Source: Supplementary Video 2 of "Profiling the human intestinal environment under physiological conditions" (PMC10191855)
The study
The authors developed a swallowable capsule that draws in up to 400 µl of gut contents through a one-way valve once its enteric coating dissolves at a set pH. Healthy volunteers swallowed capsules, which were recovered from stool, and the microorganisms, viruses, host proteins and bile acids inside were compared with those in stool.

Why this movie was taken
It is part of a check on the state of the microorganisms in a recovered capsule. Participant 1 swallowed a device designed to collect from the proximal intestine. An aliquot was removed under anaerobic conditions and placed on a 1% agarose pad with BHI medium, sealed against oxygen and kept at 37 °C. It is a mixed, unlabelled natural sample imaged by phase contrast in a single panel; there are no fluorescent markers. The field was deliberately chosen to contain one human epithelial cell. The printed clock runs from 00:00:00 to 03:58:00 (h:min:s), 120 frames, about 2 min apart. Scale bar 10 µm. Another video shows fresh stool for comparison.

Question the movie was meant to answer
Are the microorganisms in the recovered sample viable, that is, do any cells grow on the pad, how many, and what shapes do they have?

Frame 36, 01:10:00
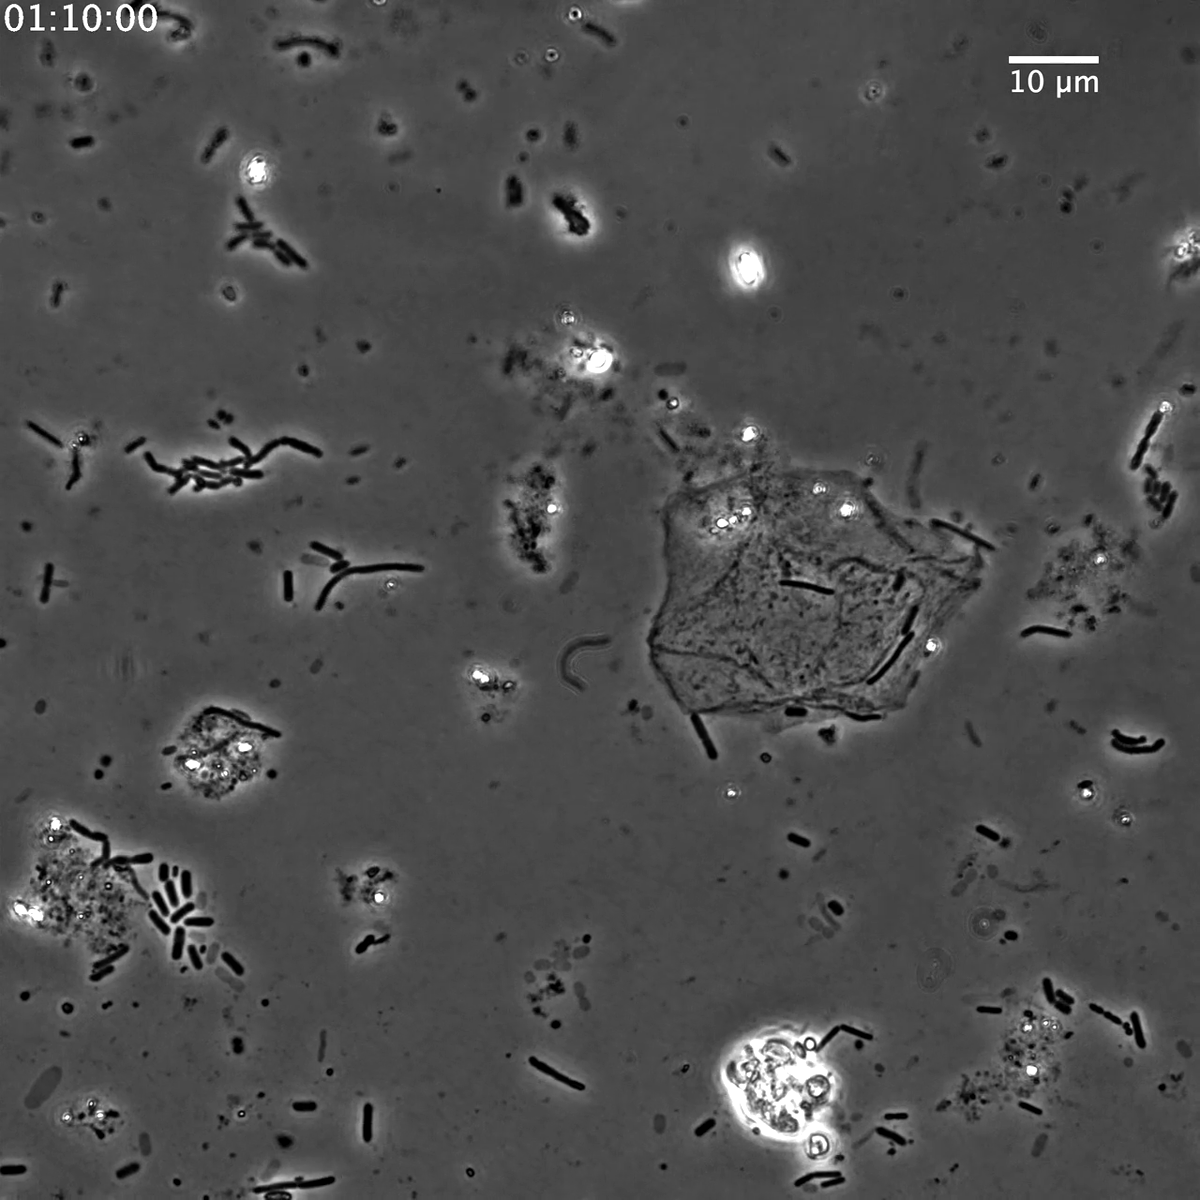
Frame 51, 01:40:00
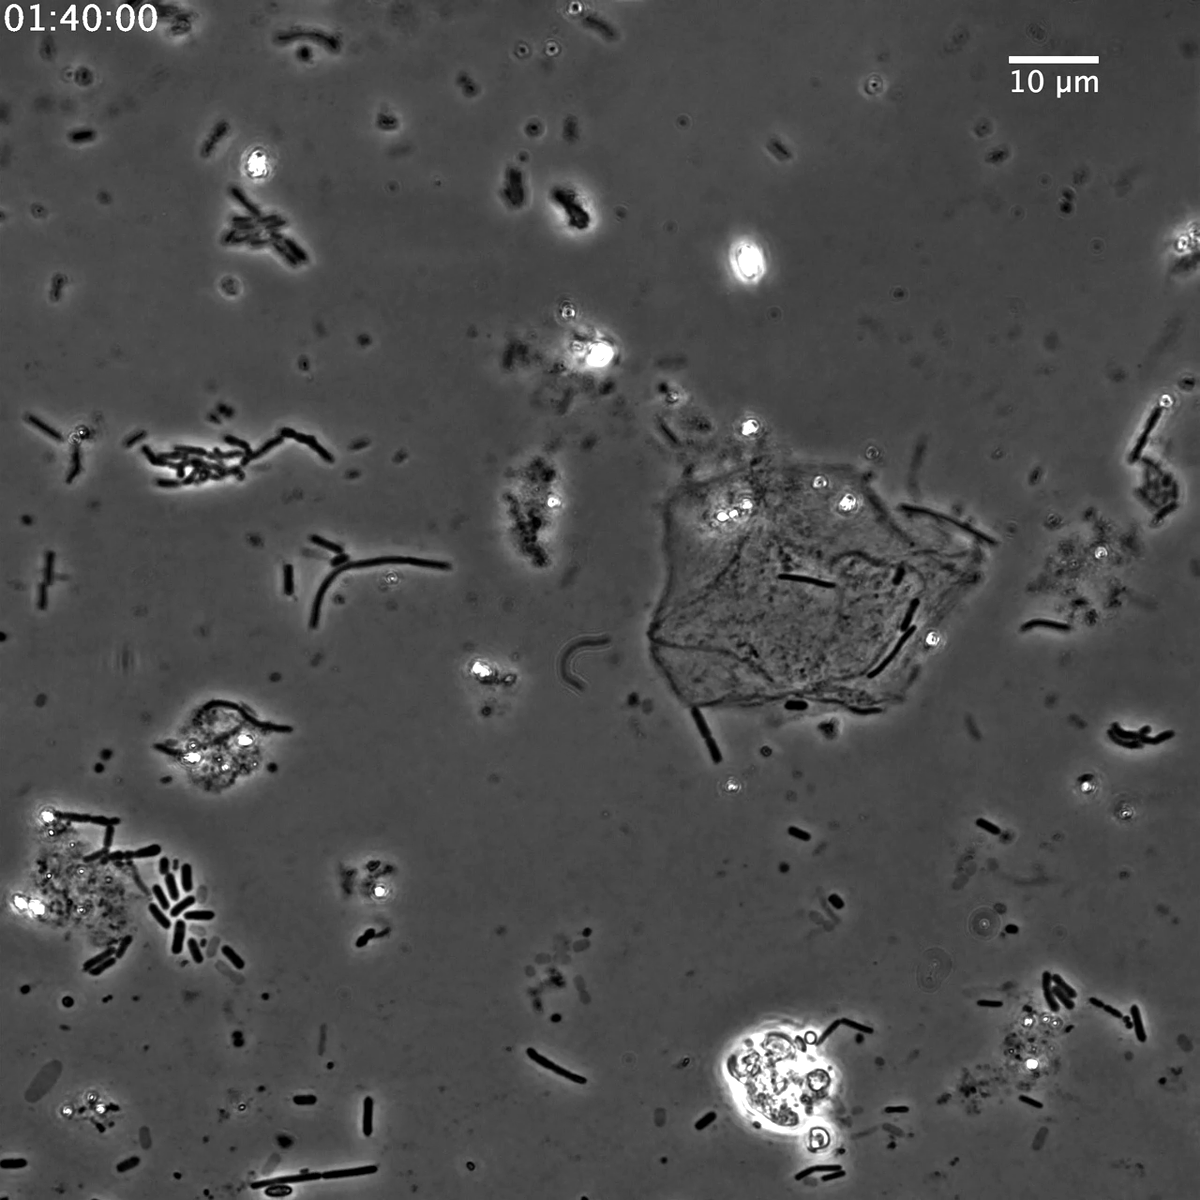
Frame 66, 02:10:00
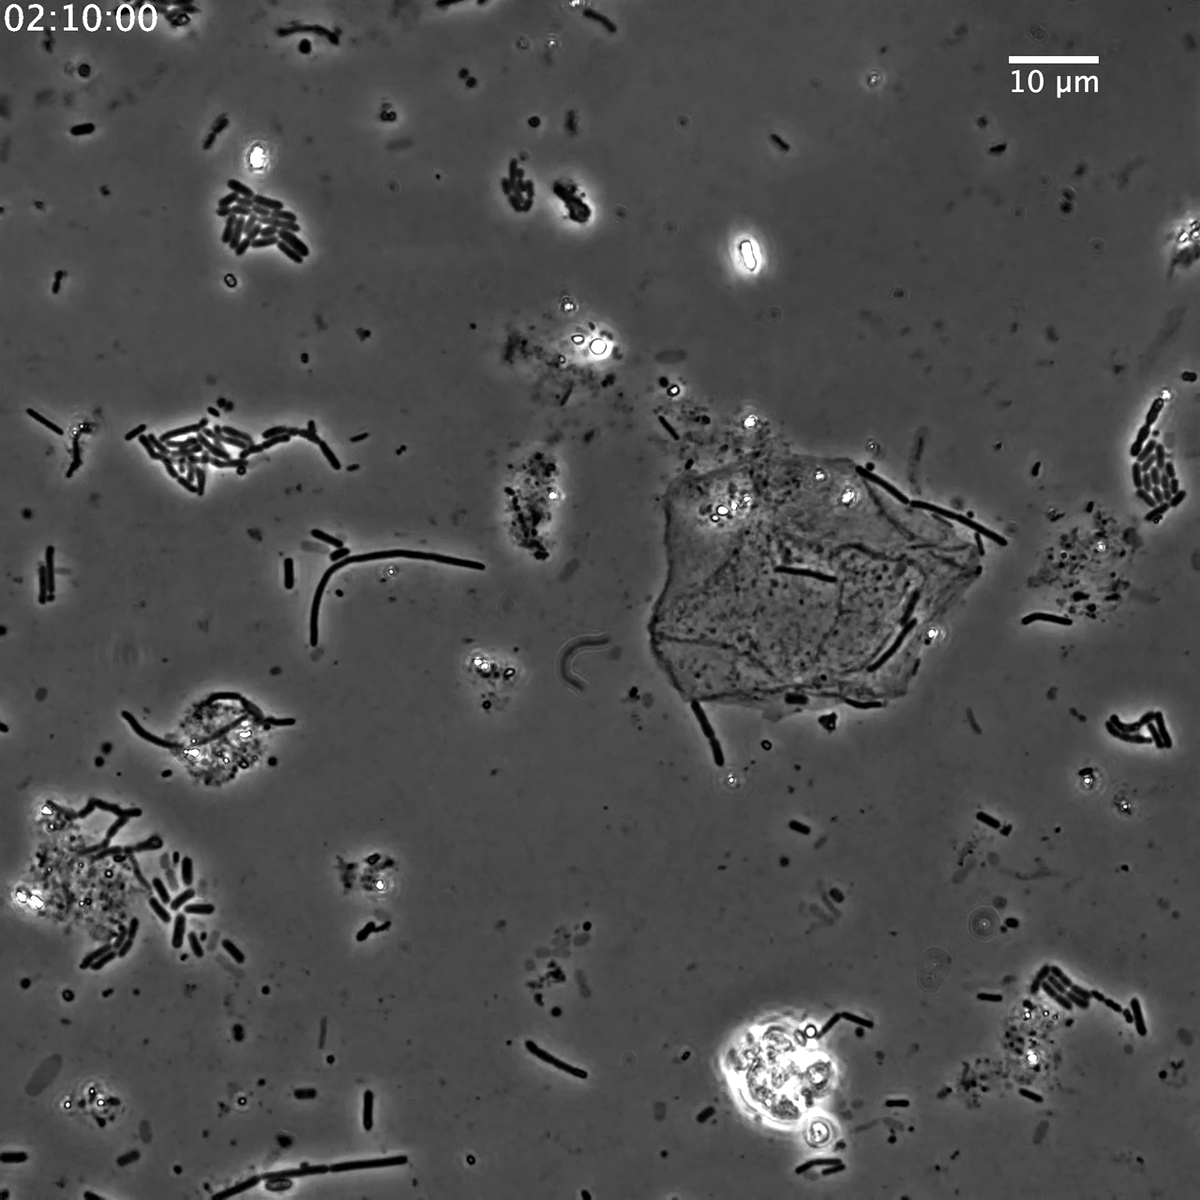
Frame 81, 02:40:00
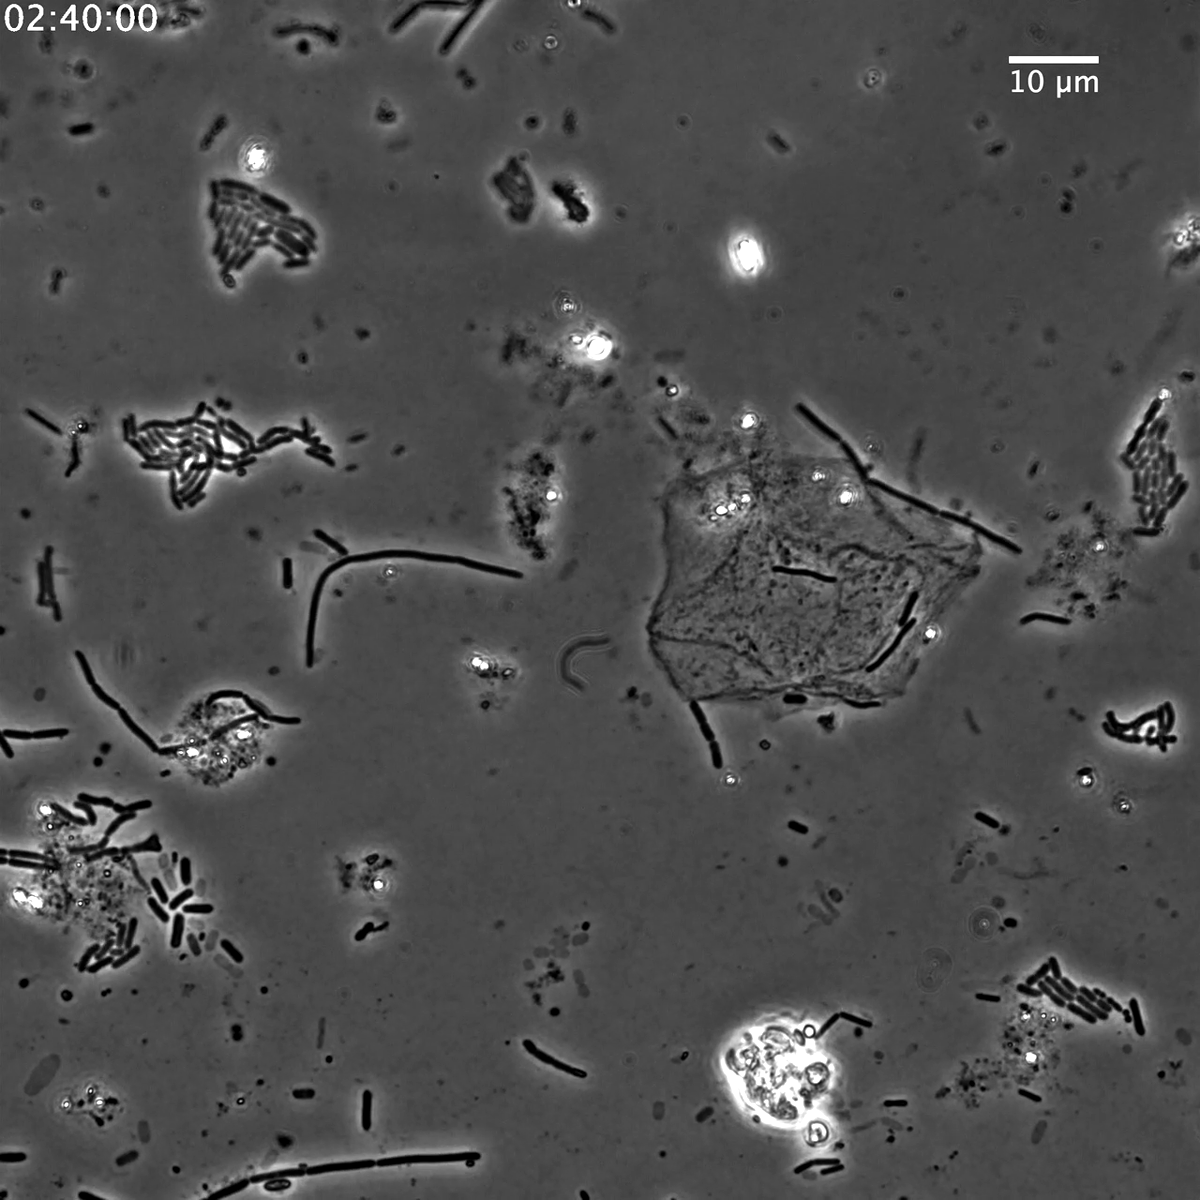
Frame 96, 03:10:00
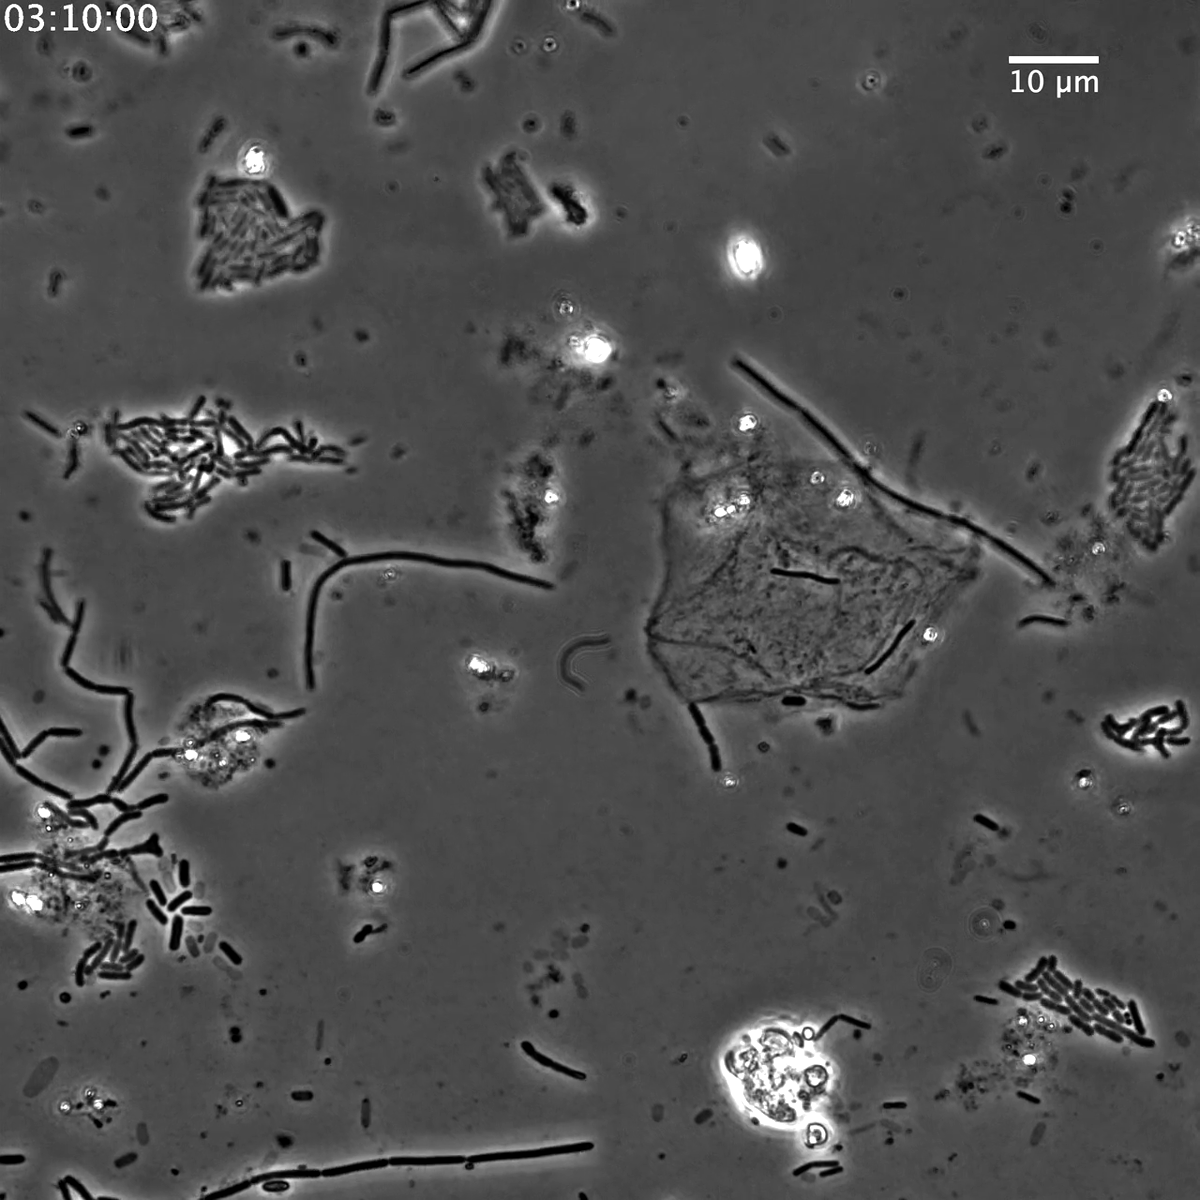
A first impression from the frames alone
An unbroken filament extends at a nearly constant speed instead of exponentially. Seen: the lengths in the notes (about 14, 20, 27, 33, 39, 43 and 46 µm at 01:10, 01:40, 02:10, 02:40, 03:10, 03:40 and 03:58) give about 0.2 µm per min from 01:10 to 03:10, then about 0.13-0.16. No break is visible, while separating lineages nearby keep multiplying. What looks like a lengthening doubling time is mostly linear extension. Established: a bacterium adding wall along its whole length, with enough DNA and ribosomes, should extend roughly exponentially; linear growth is expected if the growth zones or the active genome copies are fixed in number. Inference: this cell may have resumed mass growth without resuming replication or division, for example after DNA damage. Alternatives are a polar grower, a chain with hidden septa, or friction. Late contact of its lower tip with another chain could explain only the last slowing.

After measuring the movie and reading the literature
A growing gut filament that gradually slows down
One undivided gut bacterium (1 of 1 such filament followed) grew from 7 to 47 µm in four hours: its growth was near-exponential up to about 20 µm, then at roughly steady speed, then slower, while four of four measured dividing neighbours were still speeding up or doubling at a steady pace until about 3 h 10 min.

This rests on one filament, with no DNA or membrane dye, so the cause of its growth curve is untested. 

The cell is a bent rod left of the epithelial cell in a sample from a swallowed capsule. I removed stage drift and traced its midline in every frame. It lengthened from 7.0 to 46.9 µm in 238 min, in line with the first reader's lengths.

The claim of constant speed is only partly right. Speed rose fourfold, from 0.06 to 0.25 µm/min by 120–140 min, then fell to 0.14. From 70 to 190 min a line beats an exponential (residual 0.26 against 0.94 µm), but a sigmoid is better (0.10). From 30 to 100 min growth was near-exponential. Doubling time was shortest, 54 min, at about 14 µm. Width stayed near 0.7 µm to 190 min.

Along the midline there are no sharp gaps, whereas the same trace finds them in two of two nearby chains; cross-walls without constriction remain possible. One faint mark stayed at 75–78% of the length while both sides grew (+54% and +35%), favouring wall insertion along the cell over tip growth.

The pad was not yet exhausted. From 130 to 190 min the filament doubled in about 104 min, while four of four measured dividing neighbours did not slow: an epithelial-edge chain (48 min), two microcolonies (about 45 and 51 min), and the bottom chain, whose tip sped up. Against a special cause, the epithelial-edge chain slowed after 190 min, and two other rods touching the epithelial cell grew slowly or stopped. Contact with another chain came only near 210 min, after the relative slowing had begun at 80–100 min.

The best reading is a non-dividing filament whose growth capacity failed to keep up with its size. Its curve resembles E. coli blocked in replication (PMC11666246), whereas FtsZ-deprived E. coli keeps growing largely unaffected (PMC5061873). But plain decline of this cell with time is nearly as likely, since length and time cannot be separated in one cell.

The source paper reports viability and labels filamentous rods in another field; this field appears as a still that marks only the human cell (Extended Data Fig. 4). I found no growth curve in the passages read, and the Reporting Summary gave no readable text. The curve appears unreported, but the behaviour is a new example of a known kind. DNA and membrane dyes on repeat samples would decide.

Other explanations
1. Ordinary decline of this cell or species with time (damage, inhibitor, nutrient or acid sensitivity), with no length dependence: about 37%. For: n = 1, unknown species, smooth fall, other individuals slow or stop, epithelial chain slows after 190 min. Against: four neighbours still grow well; no crowding when it begins.

2. Chain with cross-walls that do not constrict: about 10%. For: invisible in phase contrast; in PMC12140426 chains segmented as single cells until FM4-64 showed septa. Against: a check. Would not by itself explain slowing.

3. Polar or fixed-zone growth: about 6%. For: predicts linear growth. Against: early near-exponential rise, fourfold increase in speed, mark at constant fraction with both sides longer. Sliding of material round the bend is not strictly excluded, and only one mark was followed.

4. Friction or blockage: about 4%. Against: relative slowing from about 80–100 min, contact only near 210 min (frame 106); both arms slow; a chain reached 67 µm on the same pad.

5. Measurement artefact: about 3%. Drift removed, traces overlie the filament, width steady to 190 min.

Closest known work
Nearest: PMC11666246 (opened). E. coli with replication blocked (CRISPRi oriC or dnaC2) grows as filaments sub-exponentially: absolute rate nears a plateau, relative rate falls with size; multi-genome FtsZ-depleted filaments do not; divergence also in Caulobacter. Same: phase-contrast filament, steady width, curve shape. Differs: engineered strains, many cells, genome number measured. Left as new: only one natural, unidentified gut filament with a similar curve.

PMC8594916 (opened): Corynebacterium glutamicum, apical growth, asymptotically linear. Differs: polar grower; here growth appears dispersed and later falls below linear.

PMC12140426 (opened): C. difficile on anaerobic pads, long chains with septa seen by FM4-64. Same setting; differs in septa and exponential fits.

PMC5061873 (opened): FtsZ-deprived E. coli filaments with growth largely unaffected for at least six mass doublings (bulk), so blocked division alone need not slow growth.

Abstract only: PMC11996336, model of non-exponential growth with DNA-dependent transcription; PMC10989894, D-amino-acid labelling of mouse gut bacterial growth patterns.

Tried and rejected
Automatic colony outlines failed once monolayers turned grey; in a check A fails after frame 96 and D is under-filled after about frame 102, so only frames 66–96 are used. Colony B merges with neighbours and was not used. Bent-filament lengths in frames 107–113 leak into the touching chain; the 206–220 and 220–238 min bent rates printed in a check are invalid. Epithelial-chain tips were placed by eye in 12 frames (rough error 0.5 µm or more; its 190–206 interval, 117 min, is noisy). Bottom-chain tip tracking failed in 100–120 min (negative speed); only 140–200 min is used, and a tip speed is not a whole-chain length. Curvature tracks were not used alone since bends may be buckling. Other long rods checked as a second case: none reached a comparable undivided length.

